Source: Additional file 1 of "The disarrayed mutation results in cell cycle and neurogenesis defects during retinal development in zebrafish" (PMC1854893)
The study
The authors characterise disarrayed, a recessive zebrafish mutation isolated in an ENU screen for retinal lamination mutants. They examine the cell cycle and neurogenesis in the developing retina, comparing mutants with wild-type siblings.

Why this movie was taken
It is the mutant half of a pair of time-lapses (the other is wild-type) of interkinetic nuclear migration, the oscillation of the nucleus within a neuroepithelial progenitor cell that correlates with cell cycle progression. A living, anaesthetised disarrayed embryo is mounted with its eye facing up and imaged by confocal microscopy at 28.5 °C. Injected plasmid makes only a subset of nuclei express the fusion protein histone2B-GFP, shown in white; the nucleus of the monitored cell is pseudo-coloured green. Single panel of selected z-planes. Red dashed lines in the first frame mark the apical (left) and basal (right) surfaces; the lens is labelled. The clock gives developmental time as hours:minutes, from 31:48 to 43:48. Methods state one z-stack every 12 min. No scale bar.

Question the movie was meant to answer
In a disarrayed retina, how does the nucleus of a progenitor cell move between the apical and basal surfaces over time, and if it divides, when, where and how often?

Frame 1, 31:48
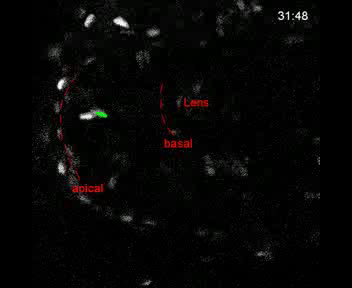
The retina at this stage is a pseudostratified neuroepithelium: each progenitor is thought to span from the apical surface, facing the pigmented epithelium, to the basal surface beside the lens, with its nucleus travelling along that thin column. In wild-type neuroepithelia, nuclei typically replicate DNA away from the apical surface, return apically in G2, round up and divide there, then drift back or leave the cycle as neurons. Actomyosin and microtubule motors have been implicated in this movement. Histone2B-GFP labels chromatin, so it reports nuclear position and should reveal mitotic condensation and separation, but not the cell's processes. Because expression is mosaic, one nucleus can be followed among unlabelled neighbours, to ask whether loss of disarrayed function alters its route or the timing and place of division.

At 31:48 the monitored nucleus lies about two-fifths of the way from apical to basal, slender and aligned with the apicobasal axis, as expected in a crowded epithelium. Its smooth, elongated outline and distance from the apical surface suggest interphase, though G1, S and early G2 cannot be told apart. A second labelled nucleus sits just apical to it, perhaps a sister, but no division was seen. The flattened nuclei along and just outside the apical boundary probably belong to the pigmented epithelium or other surrounding tissue. One frame cannot give the direction of travel.

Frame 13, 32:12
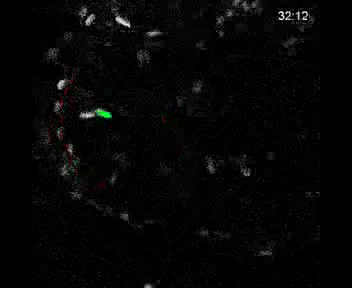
The monitored progenitor stays in interphase, and its nucleus makes at most a small basal move. The nucleus holds still to 32:00. By 32:12 its basal end reaches slightly closer to the lens, by about one-twentieth of the retinal depth, while its apical end has hardly shifted. The nucleus therefore looks longer and fuller rather than displaced as a whole, and part of this may come from the pseudo-colour covering more of the same nucleus. The labelled neighbour just apical to it keeps its place, so the tissue has not drifted.

In wild-type zebrafish retina, nuclei in G1 and S move slowly and erratically, probably pushed partly by crowded neighbours, whereas late G2 brings a fast, directed, actomyosin-dependent run to the apical surface. This nucleus shows no such run, and its chromatin neither rounds up nor condenses, so mitosis does not look imminent. A single small step cannot establish sustained basal migration or a mutant defect.

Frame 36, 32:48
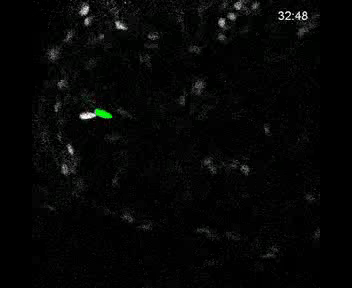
The monitored progenitor remains in interphase, and its nucleus stays parked between 32:12 and 32:48. Both ends of the nucleus keep their positions, so the slight basal extension noted earlier has not grown into sustained basal migration. The chromatin stays elongated along the apicobasal axis, with no rounding or separation. A pause of at least 36 min is compatible with G1, S or early G2, when wild-type retinal nuclei also often make little net progress, so it is not by itself a disarrayed phenotype.

The labelled nucleus just apical to it is equally still, and the two remain end to end, perhaps because both are held in the same packed column of cells. That neighbour looks brighter and fuller but stays elongated, which fits a change in focus or image quality better than mitotic condensation. A faint labelled nucleus now detectable just basal to the monitored one probably lies mostly outside the chosen planes; nothing shows that it arose by division.

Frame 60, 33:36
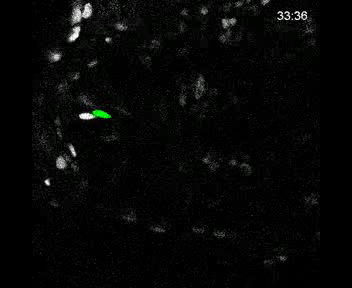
The monitored progenitor stays in interphase, and its nucleus makes no net basal journey: it has stayed close to its 32:12 position for about 84 min. Between 32:48 and 33:24 its apical end advances by about a quarter of a nuclear length along the flank of the labelled neighbour, while its basal end barely moves; it then stops by 33:36. The neighbour drifts the same way by about one-tenth of its length, so only part of the shift is independent. It is far from the sustained apical run expected in late G2. The chromatin keeps its slender, tapered shape, with no sign of mitotic condensation in either nucleus.

Two nuclei holding nearly the same relative positions for this long suggests that neither is being driven strongly by motors, and that crowding probably confines both. In wild-type retina the cycle lasts 4 to 11 h and directed movement takes less than a tenth of it (PMC2791877), so such a wait is still unremarkable. If disarrayed lengthens a phase, only the time of the next division could begin to show it. The faint nucleus now clearer beside the neighbour has probably moved into the selected planes; no division produced it.

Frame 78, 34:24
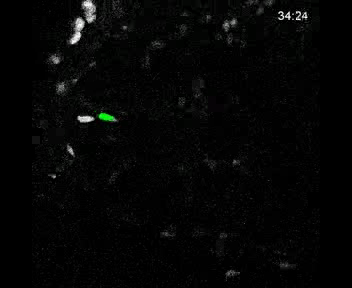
The monitored progenitor, still in interphase, now makes its first clear net move: its whole nucleus slides basally. Both ends advance toward the lens by about a third of a nuclear length, mostly from 33:48 onward. The labelled neighbour stays put or shifts very slightly apically, so the overlap between them opens into a gap. Drift of the whole tissue would have carried both nuclei the same way, so this is real movement within the epithelium.

The slow pace, spread over roughly 36 min, is unlike the fast apical run of late G2 and resembles the gradual basal drift of wild-type nuclei in G1 or S. In wild-type retina that drift behaves like diffusion away from the crowded apical side, and nuclear speeds do not correlate with those of immediate neighbours, which argues against single passing nuclei shoving others along (PMC7538155). The same crowding probably acts here, though a slow motor-based pull cannot be excluded. The earlier idea that crowding confines both nuclei needs softening, since this one can move independently. Its chromatin remains elongated and uncondensed, so there is no sign of mitosis and no evident mutant defect in this step.

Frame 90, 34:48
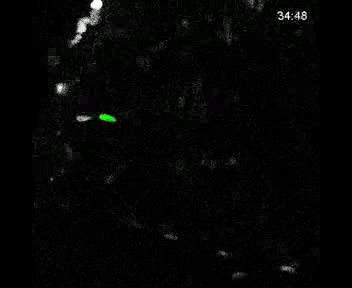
The monitored progenitor's basal move has stopped: its nucleus holds its new, more basal position from 34:24 to 34:48, still elongated along the apicobasal axis with uncondensed chromatin, so the cell remains in interphase. A step followed by a pause fits the passive, stop-start movement described for wild-type nuclei in G1 and S, and argues against a motor steadily hauling this nucleus toward the lens, although two intervals cannot exclude intermittent pulling.

The labelled neighbour edges apically by about a tenth of its length, so the gap between the two nuclei widens a little further, now because of the neighbour alone. It also dims and narrows at its basal end, probably because it is slipping out of the selected planes, which could exaggerate the shift. Its slow pace and lack of rounding do not establish a G2 run to the apical surface. Neither nucleus divides, and no disarrayed defect is evident yet.

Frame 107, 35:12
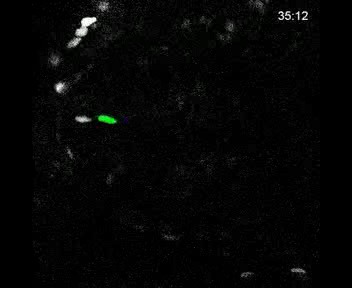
The monitored progenitor remains in interphase, and its nucleus rests at the more basal position it reached by 34:24. Between 34:48 and 35:12 it shifts very slightly apically and back, with no net travel. The pause now lasts about 48 min, which strengthens the reading of a step followed by confinement, probably by packed neighbours, rather than steady hauling toward the lens. Its chromatin stays elongated and uncondensed, so neither G2 migration nor mitosis is evident.

The labelled neighbour also stays in place, so its small apical shift has not become a run to the apical surface. Its signal recovers only in part, so it may still lie partly outside the selected planes.

Another labelled nucleus, compact and rounded, sits level with the apical margin without separating into two. It lies just outside the apical boundary as outlined at the start, with a faint labelled strand beside it that follows that boundary, so it probably belongs to the pigmented epithelium or other tissue around the retina. A rounded outline there is therefore weak evidence of a retinal mitosis.

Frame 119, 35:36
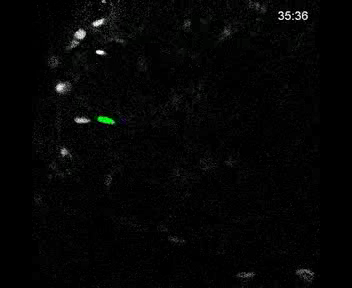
The monitored progenitor remains in interphase, and its nucleus makes no independent move from 35:12 to 35:36. Both it and its apical neighbour shift by the same tiny amount, so this is local tissue drift. The basal position has now been held for about 72 min, and the elongated, uncondensed chromatin gives no sign of late G2 or mitosis.

Elsewhere, a small, very bright nucleus appears at 35:24 and persists at 35:36. It lies on or just outside the line along which the apical boundary would continue, and the row of bright nuclei beyond it lies further outside still, so these are probably not retinal progenitors. Such compact chromatin could be mitotic or pyknotic, or the nucleus may simply have entered the selected planes; it gives no evidence of ectopic retinal division.

The rounded nucleus at the outer face of the apical boundary still has not separated after at least 48 min, longer than a control retinal mitosis of about 30 min (PMC3814721), which also fits an interphase cell of the surrounding tissue.

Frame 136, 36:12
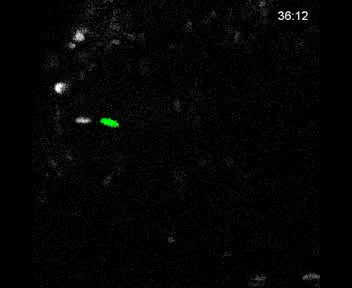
The monitored progenitor remains in interphase, and its nucleus makes a second, smaller basal move after its long pause. It begins by 35:48, advances until 36:00 and then settles, having moved about one-fifth of a nuclear length, most of it relative to its apical neighbour, which barely shifts. Its long axis also tilts slightly. Such a small, brief step followed by rest again fits passive jostling in a crowded epithelium, though intermittent pulling remains possible. Its chromatin stays elongated and uncondensed, with no sign of an apical G2 run.

The neighbour's signal weakens again at 36:00, so it is probably only partly within the selected planes.

The very bright compact nucleus at the margin fades abruptly at 35:48 without visibly separating into daughters, and another bright nucleus beyond it disappears at the same time. Together these losses point to a change in the sampled planes, so mitosis or death remains unproven. The rounded nucleus just outside the apical boundary still has not separated after at least 84 min, which fits a non-dividing cell of the surrounding tissue.

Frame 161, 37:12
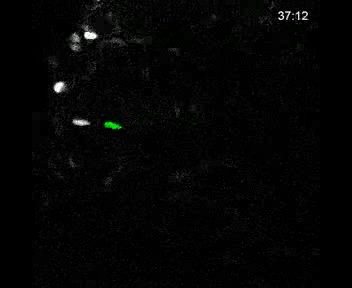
The monitored progenitor stays in interphase, and its nucleus creeps a little further basally. Its basal end advances first, by 36:24, and the apical end follows slowly until 37:12, for a net gain of about one-sixth of a nuclear length. Its chromatin remains elongated and uncondensed. The labelled neighbour extends slightly apically after 36:36, widening the gap from about half to three-quarters of a nuclear length; it brightens as it does so, and part of this extension may be more of the nucleus entering the selected planes. Both also shift sideways together while the rounded nucleus outside the apical boundary barely moves, so local rearrangement of the packed cells probably carries the pair. Opposite slow drifts suit passive jostling, but neither motor pulling nor early G2 in the neighbour is excluded.

In the cluster beyond the apical boundary, a nucleus becomes compact and very bright by 36:48 and stays undivided to 37:12. It could be mitotic, pyknotic or newly in focus, but its position makes it an unlikely retinal progenitor. The rounded nucleus just outside the boundary, still single after at least 144 min, becomes slightly oval without separating.

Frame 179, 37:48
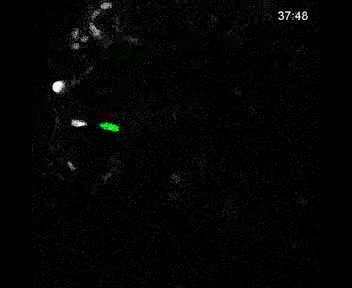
The monitored progenitor remains in interphase, and its nucleus reaches its most basal position, just past mid-depth, before slipping back slightly. Its basal end extends a little further at 37:24, withdraws by 37:36, and its apical end advances mainly by 37:48, for a net apical shift of about one-seventh of a nuclear length since 37:12. The labelled neighbour's centre shifts apically by about the same amount, and the rounded nucleus outside the boundary by less, so little of this is independent travel. The stop to the basal creep fits stop-start jostling better than a steady motor pull toward the lens. The chromatin stays elongated and uncondensed, so a G2 run cannot be inferred from so small a step.

In the cluster beyond the apical boundary, the bright compact nucleus dims and gives way to a longer one by 37:48. No paired chromatin separation is resolved, so a focus change is at least as likely as mitotic exit. The rounded nucleus becomes fuller and rounder again, undivided after at least 180 min; an interphase cell of the surrounding tissue, a dying cell or a stalled mitosis all remain possible.

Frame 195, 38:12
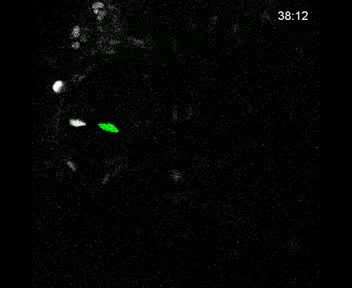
The monitored progenitor remains in interphase, and its small apical slip does not grow into a run to the apical surface. Its nucleus looks shorter at 38:00, then regains its length by 38:12 with tapered ends and a slight tilt. Its centre ends almost where it began, so this was probably a brief change in the optical section or slight deformation, not travel. The lack of follow-through supports jostling and argues against the start of rapid G2 migration, and its chromatin shows no condensation.

The labelled neighbour edges apically by less than one-tenth of its length while the rounded nucleus outside the apical boundary stays in place, a step too small to tell active migration from crowding. That rounded nucleus becomes slightly oval again without separating, now undivided for at least 204 min. The long nucleus in the cluster beyond the boundary fades, most likely by leaving the sampled planes, with no division resolved.

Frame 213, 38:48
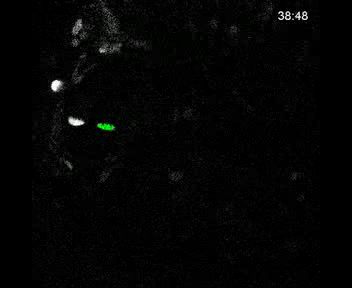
The monitored progenitor remains in interphase, and its nucleus makes no independent journey along the apicobasal axis. By 38:24 its basal end has drawn in and its tilt has lessened, leaving the nucleus about one-eighth shorter, and it then stays short to 38:48. The small apical shift of its apical end is matched by the labelled neighbour and the rounded nucleus outside the apical boundary, so that part is tissue drift. Having switched from short to long and back within 24 min, the nucleus is more probably rocking in its packed column, or being sectioned differently, than starting a G2 run. Its chromatin neither rounds up nor condenses.

Beyond the outlined retina, about where the apical boundary would continue, a compact bright nucleus appears at 38:24, then dims and gives way to a broader, faint patch by 38:48. No paired chromatin separates and the cell is probably not a retinal progenitor, so a focus change is the likelier reading. The rounded nucleus, undivided after at least 240 min, still shows no mitotic progress.

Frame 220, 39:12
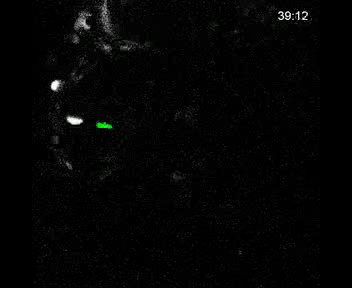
The monitored progenitor remains in interphase, and its nucleus makes no independent apical run. It and the labelled neighbour shift apically together by about one-tenth of a nuclear length, keeping the gap between them, while the rounded nucleus outside the apical boundary barely moves. Local movement of the packed cells probably carries the pair, as a G2 run would be expected to bring the monitored nucleus toward its neighbour. Its chromatin looks fuller at 39:00, then thinner and slightly shorter at 39:12, more likely from sectioning or pseudo-colour coverage than from condensation.

After 7 h 24 min, this cell has not divided. Earlier estimates for wild-type retinal progenitors run from 4 to 11 h (PMC2791877), so a longer cycle is possible but unproven.

The rounded nucleus remains single after at least 264 min. A compact, elongated nucleus appears at 39:00 about where the apical boundary would continue and fades by 39:12 without resolved daughters, which again favours a change in focus over mitosis.

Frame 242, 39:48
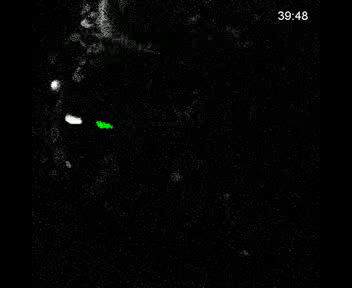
The monitored progenitor remains in interphase, and its nucleus is parked again, so the small apical shift it shared with its neighbour before 39:12 was not the start of a G2 run. Its basal end reaches slightly further toward the lens at 39:24 to 39:36 and draws back by 39:48, leaving a slight tilt but no net travel, as expected of a nucleus rocking among packed cells. Its chromatin stays elongated and uncondensed after 8 h without division. That would fit a long cycle or a cell that has stopped cycling, but the time of its last division is unknown, so neither can be concluded.

The labelled neighbour edges apically by less than one-tenth of its length and stays elongated. Its small apical steps since about 36:36 are adding up, but at a pace far slower than a typical late-G2 run, so gradual displacement is likelier. The rounded nucleus outside the apical boundary is still single after at least 300 min and looks slightly smaller and dimmer, which could reflect focus or slow degeneration.

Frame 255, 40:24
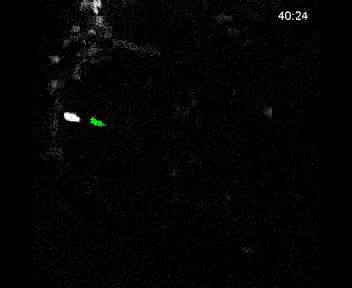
The monitored progenitor, still in interphase, now makes its clearest independent apical move. By 40:00 its nucleus has shifted toward the apical surface by about one-quarter of a nuclear length, while the labelled neighbour stays still, so neither tissue drift nor a change of shape explains it. It advances more slowly to 40:12, about twice as far as the neighbour, and is nearly parked by 40:24. The total is about two-fifths of a nuclear length, and the gap between the two has narrowed by about a third. A step that slows and stalls fits jostling or an intermittent motor pull better than sustained late-G2 migration, though an early or interrupted G2 movement is possible. Its chromatin stays elongated, with no rounding or condensation.

The rounded nucleus outside the apical boundary, single until at least 40:12 (324 min), dims abruptly by 40:24 without resolved daughters but remains faintly visible in the same place. Another nucleus outside the boundary brightens at the same time, so a change in the sampled planes is the likeliest cause; this is no evidence of division, death or clearance.

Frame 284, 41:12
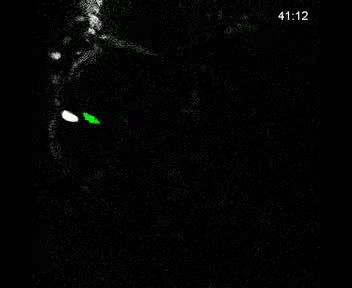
The monitored progenitor makes a second independent apical move, so its nucleus is now progressing in steps toward the surface where wild-type progenitors divide. It holds position to 40:48, apart from a brief shortening at its basal end, then shifts apically by about one-fifth of a nuclear length by 41:00 and creeps slightly further by 41:12. The labelled neighbour edges apically much less, so the gap between them halves.

Two steps the same way since 39:48, without a return, make random jostling alone less convincing and an intermittent motor pull more plausible, perhaps in early G2. Still, the pauses differ from a sustained late-G2 run, and basal-moving nuclei could be displacing it. Its chromatin stays elongated and uncondensed, with no mitosis after 9 h 24 min.

The neighbour has nearly reached the apical boundary by slow steps, yet its nucleus remains elongated. Being near the apical surface has therefore not yet brought mitotic rounding.

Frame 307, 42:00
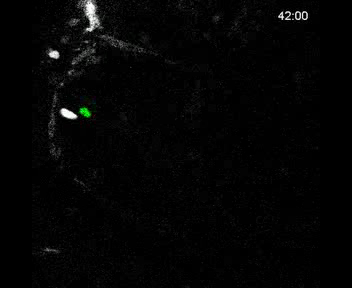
The monitored progenitor probably enters late G2. Between 41:12 and 41:36 its nucleus makes its fastest sustained apical move so far, about two-fifths of a nuclear length along the apicobasal axis plus a similar sideways step, and slides alongside the end of the almost stationary labelled neighbour. This continues the earlier apical steps, so an active, probably actomyosin-driven pull now fits better than jostling alone. The advance then stalls: the nucleus gains little by 41:48 and has slipped slightly basally by 42:00, an interruption not expected of a single sustained run.

The nucleus becomes shorter and fuller by 41:36 and nearly round at 41:48, its first such change in about 10 h, but by 42:00 it is smaller and oval again. Mitotic rounding would be expected to persist, and this nucleus is still about one nuclear length short of the apical boundary, so tilting as it squeezes past the neighbour, or a change in the part lying within the selected planes, is likelier than the start of mitosis. The pseudo-colour hides brightness, so condensation cannot be judged, and no daughters have separated.

The neighbour, closer to the apical boundary, stays elongated, so apical proximity alone is not triggering rounding.

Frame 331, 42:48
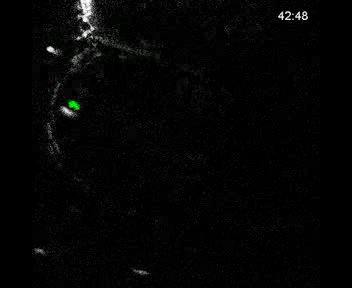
The monitored progenitor completes its apical return and reaches mitosis close to the apical surface, the usual site in wild-type retina. By 42:12 its nucleus, elongated again, has jumped about three-quarters of its length apically, and a similar distance sideways, to lie beside the nearly stationary neighbour. The neighbour dims and thins at the same time, so the sampled planes have shifted, but its position has not, and the jump is real. It is this nucleus's fastest step, probably actomyosin-driven, yet it covers only about one-eighth of the retinal depth in 12 min; wild-type runs typically cover 30 to 70% of the depth in about 14 min (PMC2791877). At 42:24 the nucleus is rounded, and the authors mark "division".

No pair of daughters is resolved; the sister may lie outside the selected planes, so the annotation, not visible separation, establishes division. The marked nucleus stays apical and compact at 42:36, then shifts basally by about a third of a length by 42:48, probably one daughter starting to leave the surface.

Division comes 10 h 36 min after tracking began, so the cycle lasted at least that long, near the top of the 4 to 11 h estimated for wild type (PMC2791877). In the companion wild-type embryo, imaged about 5 h younger, marked divisions recur after 5 to 7 h. In this cell, apical migration and division still work; slow timing is the likelier defect.

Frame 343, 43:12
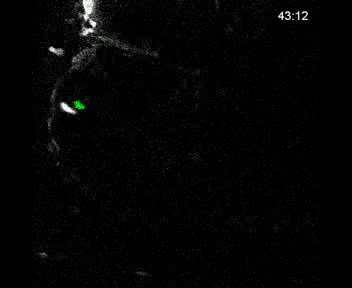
The tracked daughter keeps leaving the apical surface after the marked division, so the basal phase of interkinetic migration also takes place in this mutant cell. Its nucleus moves toward the lens in two similar steps, by 43:00 and again by 43:12, gaining about two-fifths of a nuclear length in total. The labelled neighbour makes no matching basal move, so this is not tissue drift.

The pace is well below that of the fastest step of the apical return. In wild-type retina, most daughter nuclei leave the apical surface within minutes of birth, in a brief, basally biased burst, before their movement becomes random (PMC7538155); some are carried about 40% of the depth in roughly 7 min (PMC2791877). No such burst is seen here, although the wild-type nuclei vary. Passive displacement from the crowded apical side could produce this gradual departure, though a motor-driven component cannot be excluded.

The nucleus is still compact but tapers basally by 43:12, which fits early G1 reshaping. It could belong to a re-entering progenitor or a newborn neuron, and no sister is resolved. The neighbour brightens and shifts slightly sideways but stays elongated, giving no sign of mitosis despite hours near the apical boundary.

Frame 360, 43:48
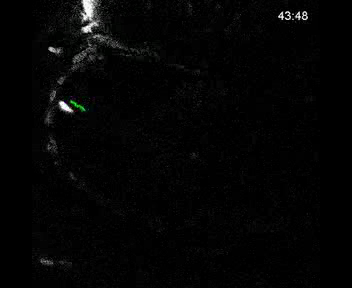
The tracked daughter's departure from the apical surface stalls, and its nucleus reshapes instead of travelling. A tiny basal advance at 43:24 is not sustained. The nucleus then lengthens along the apicobasal axis, thinning markedly by 43:48, mainly as its apical end extends while its basal end hardly moves. This fits return to an elongated interphase form in a crowded epithelium, probably in early G1. The extreme thinness may partly reflect slipping out of the selected planes or incomplete pseudo-colouring. Such stop-start movement favours passive displacement over steady basal pulling.

The neighbour becomes slightly shorter and fuller and edges apically, partly with the tissue; it may be approaching mitosis, but it has neither rounded nor divided.

Over 12 h, this mutant progenitor completed an apical run and one marked division near the apical surface. Migration and division therefore remain possible without disarrayed function. A prolonged cycle is the likelier defect, but one cell with no observed previous division cannot prove it, nor show whether the daughter will cycle or differentiate.

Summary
Retinal progenitors span a pseudostratified epithelium, and their nuclei move along the apicobasal axis as the cell cycle proceeds. In wild-type retina, slow, erratic interphase movement gives way to a fast, actomyosin-dependent apical run before mitosis (PMC2791877). In this mutant cell, the histone2B-GFP-labelled nucleus began about two-fifths of the way from the apical to the basal surface. It moved basally in small steps with long pauses, mainly between 33:48 and 34:24 and between 35:36 and 37:24, reaching just past mid-depth. Passive crowding probably caused most of this.

The nucleus then drifted slightly apically, largely together with its labelled neighbour, until independent apical steps at about 40:00 and 41:00. Faster advances followed by 41:36 and 42:12, probably motor-driven in G2, separated by a stall at 41:48 to 42:00. It rounded near the apical surface at 42:24, where the authors mark division. The tracked daughter moved basally until 43:12, stalled, and became slender by 43:48, probably in early G1. Apical migration, mitosis and departure from the surface therefore all remained possible in this mutant.

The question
The nucleus drifted basally to just past mid-depth, never reached the basal surface, returned apically in steps, and divided once, close to the apical surface, at 42:24. The movie answers route, place and number of divisions for this cell fairly clearly (34:24, 37:24, 40:00, 41:36–42:24 and 42:24–43:12). The division itself rests on the authors' mark, because no sister was resolved.

Timing is answered only partly. No earlier division was seen, so the cycle lasted at least 10 h 36 min, assuming the same cell was followed throughout. In the companion wild-type movie, two monitored nuclei are marked dividing at 27:36 and 28:24 and four more divisions follow between 33:24 and 34:36, which gives cycles of 5 to 7 h. The contrast suggests a prolonged cycle in the mutant. It is still one mutant cell, imaged about 5 h later in development, and published wild-type estimates reach 11 h (PMC2791877), so the movie cannot establish prolongation or identify the affected phase.

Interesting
1. The apical return was slow and interrupted: separated steps began more than two hours before division, and even the fastest step covered only about one-eighth of the retinal depth in 12 min, against 30 to 70% in about 14 min in wild type (PMC2791877). G2 might be prolonged, the pull might be weak, or crowding might have moved the nucleus before the motor-driven phase. Confidence is moderate for the steps and low for the cause. Imaging PCNA with a myosin reporter in many mutant and wild-type cells would time S phase and G2 against movement.

2. The labelled neighbour approached the apical boundary by 41:12 but stayed elongated to 43:48. Apical position apparently does not suffice for mitosis; the cell could be cycling slowly or becoming a photoreceptor. Confidence is high for the behaviour and low for its fate. Longer tracking with PCNA and *atoh7* or *crx* reporters would help. If the pair are sisters, which is unknown, their cycles are out of step.

3. A rounded nucleus stayed undivided for at least 324 min. It lies just outside the apical boundary, and the cluster of bright nuclei that come and go lies further out, so these are probably pigmented-epithelium or other surrounding cells and say little about retinal mitosis. Confidence is moderate for the position and low for identity; pigmented-epithelium, phospho-histone H3 and cell-death markers would settle it.

